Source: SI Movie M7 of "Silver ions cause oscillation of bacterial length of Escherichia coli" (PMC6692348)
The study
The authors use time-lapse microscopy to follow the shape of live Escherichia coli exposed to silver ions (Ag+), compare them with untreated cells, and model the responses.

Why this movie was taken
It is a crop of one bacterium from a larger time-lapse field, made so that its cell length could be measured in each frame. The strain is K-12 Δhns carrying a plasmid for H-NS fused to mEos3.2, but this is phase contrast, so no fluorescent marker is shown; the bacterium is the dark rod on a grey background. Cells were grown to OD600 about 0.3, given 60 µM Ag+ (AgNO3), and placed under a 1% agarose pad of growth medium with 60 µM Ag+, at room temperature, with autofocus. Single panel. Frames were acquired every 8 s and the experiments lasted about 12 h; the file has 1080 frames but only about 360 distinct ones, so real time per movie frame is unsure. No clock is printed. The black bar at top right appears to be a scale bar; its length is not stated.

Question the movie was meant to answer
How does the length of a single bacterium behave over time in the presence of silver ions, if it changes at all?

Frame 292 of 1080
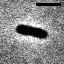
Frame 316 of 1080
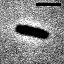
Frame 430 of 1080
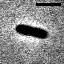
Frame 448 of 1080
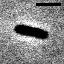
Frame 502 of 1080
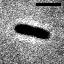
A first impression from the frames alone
Peaks repeat at nearly the same length, suggesting a stretch ceiling. Seen: from about 2.8 h the main maxima fall within about 4–7% above the starting length (near frames 250, 306, 387, 477, 684, 936 and 1047), while the lows range from about 6% below to above the start. Inference: something may limit maximum stretch. Candidates are strain-stiffening of the wall, or release of solutes through mechanosensitive channels (MscS/MscL) once membrane tension reaches threshold, which would turn steady refilling into relaxation-type swings. Tension-gated release by these channels is established; their action here is a guess.

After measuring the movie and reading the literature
Silver-stressed bacterium's length peaks: no shared ceiling shown
One silver-treated bacterium repeatedly stretched to about the same length, but only 6 of 11 swinging cells in its field had tighter peaks than troughs by a simple count, so a general limit on stretching is not shown.

The tests that would decide this, channel-deletion strains and changed osmolarity, are not in the paper and cannot be run. The test that can be run, whether peaks are tighter than troughs across cells, gave 6 of 11 in the field movie.

The cell in this movie does lengthen and shorten for twelve hours in silver, and the seven maxima named by the first reader are where it says: 4 to 7% above the starting length, with the lows between them more scattered.

The swings are probably biological. Length and width move together in all four silver single-cell movies and in 11 of 11 oscillating cells of the field, whereas the one untreated cell measured lengthens while its width falls. Cells do not swing in step overall. Against this, halo and edge blur also change with length, and the clipped images hide the cell interior. Swelling is an inference; no volume or turgor was measured.

Is there a ceiling? The seven peaks are the main ones; a fixed rule adds lower ones. Depending on the rule, peaks scatter slightly more than troughs or half as much. Against random curves with the same spectrum, tightness of the highest peaks is borderline (p about 0.04) for a window picked afterwards. The same cell measured in the field movie gives p=0.15 to 0.35.

Other cells disagree. M4 shows the reverse: lows repeat within 0.17 px, highs vary by 0.94 px; M5 and M6 show no clear difference. Some results do favour an upper limit. Pooled over the 11 field cells, tight peaks and one-sided length distributions exceed chance (p=0.03 and 0.0005), also after linear detrending; only high-pass filtering removes them, and it might remove a real ceiling. Lengths move less when longest in 9 of 11 cells, untested against a null. Two cells sit on flat plateaus before shrinking. So plateaus in a subset remain possible; a ceiling shared by these cells is not shown.

Mechanism is untested. Channel release predicts slow filling and fast loss. Falls are faster in M4 and 4 of 11 field cells, including this one, but rises are faster in 2 of 11. This cell's swings take 16 to 21 minutes each way, against about 30 seconds to 1 minute reported after down-shock. A stiffening sign in this cell's width appears in only 6 of 11.

The paper plots this cell in Fig. 1D, where both high and low states recur. It analyses timing, not peak height, and a word search found no mention of turgor, channels or width. The finding is a selective reading of a published curve; the width-length coupling is the better lead.

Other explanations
(1) Cell-specific upper plateau, from wall stiffening or another cause, about 17%. For: pooled M1 tests and 9 of 11 above; flat plateaus in (116,96) and (161,192); in M7 width-per-length slope is 0.086 long vs 0.220 short. Against: that slope is lower when long in only 6 of 11 cells; M4's cell is the reverse; extension over start spans 2.9-11.8%, though start length is arbitrary. (2) Mechanosensitive-channel release, about 5%. For: falls faster than rises in M4 (rate skew -1.84, p<0.001) and 4 of 11 M1 cells at p<0.05, including M7's own cell (-0.42, p=0.02). Against: 2 of 11 have faster rises and M5 does too (p=0.976); M7 itself gives -0.30, p=0.07; its swings 253-285-309-333 take about 21, 16 and 16 min at 40 s per frame, against about 30 s to 1 min for published recovery from down-shock. (3) Focus, threshold or tilt producing the swings, about 8%. For: length correlates with halo (r=-0.81) and edge blur (0.51; 0.67 in M4); poles are slightly blurrier when long (1.12 vs 1.00 and 1.53 vs 1.38 px); field-wide width dips near frame 1060; interior clipped to black. Against: no overall synchrony, blur change far smaller than the length change of about 3 px, both ends contribute.

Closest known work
Nearest: PMC6692348 (source, opened), same cell and curve; left over is only the peak-height comparison and the length-width coupling. PMC8372035 (opened, passages): turgor, channels and yield stress in beta-lactam lysis of E. coli; wild-type volume recovers in ~30 s after hypo-osmotic shock, 500 mM sorbitol shortens cells ~7%; similar size of change, but imposed shock and far faster. PMC8418109 (opened, passages): ~10% length strain on hyperosmotic shock used to gauge envelope stiffness; no silver, no repeated swings. PMC6222198 (opened, passages): channel abundance and survival of osmotic shock; no silver. PMC3869158 and PMC7156740: abstracts seen in search only. Nine searches found no open paper on a stretch ceiling in silver-treated cells.

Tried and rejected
Duplicate frames: none among those decoded. Field-wide drive of the length swings: no overall synchrony; one pair 15 um apart correlates at 0.55 and is unexplained. Apparent synchrony by eye of M7's cell with M1 cell (146,237): r=0.02. Ceiling at a common percentage of start: not seen. Width-length slope as a stiffening sign: 6 of 11, no consistent direction. Seven-highest-peaks test in M1: 4 of 11 cells p<0.05 in each window, but the windows take in early rise or late shrinkage; with frames 110-430, 1 of 11 raw or linear, 0 of 11 high-pass. Power: 66-88% for a simulated hard ceiling at a ratio of 0.39; M7's ratio of 0.41 just misses it. This was not simulated at M1's coarser resolution. M5's edge-blur values are invalid because a dark smudge adjoins its right pole. M6 matched to M1 cell (134,108), r=0.96, not (116,96), r=-0.18. Touching cells in M1 were left out; two steadily shrinking cells were excluded from the 11.

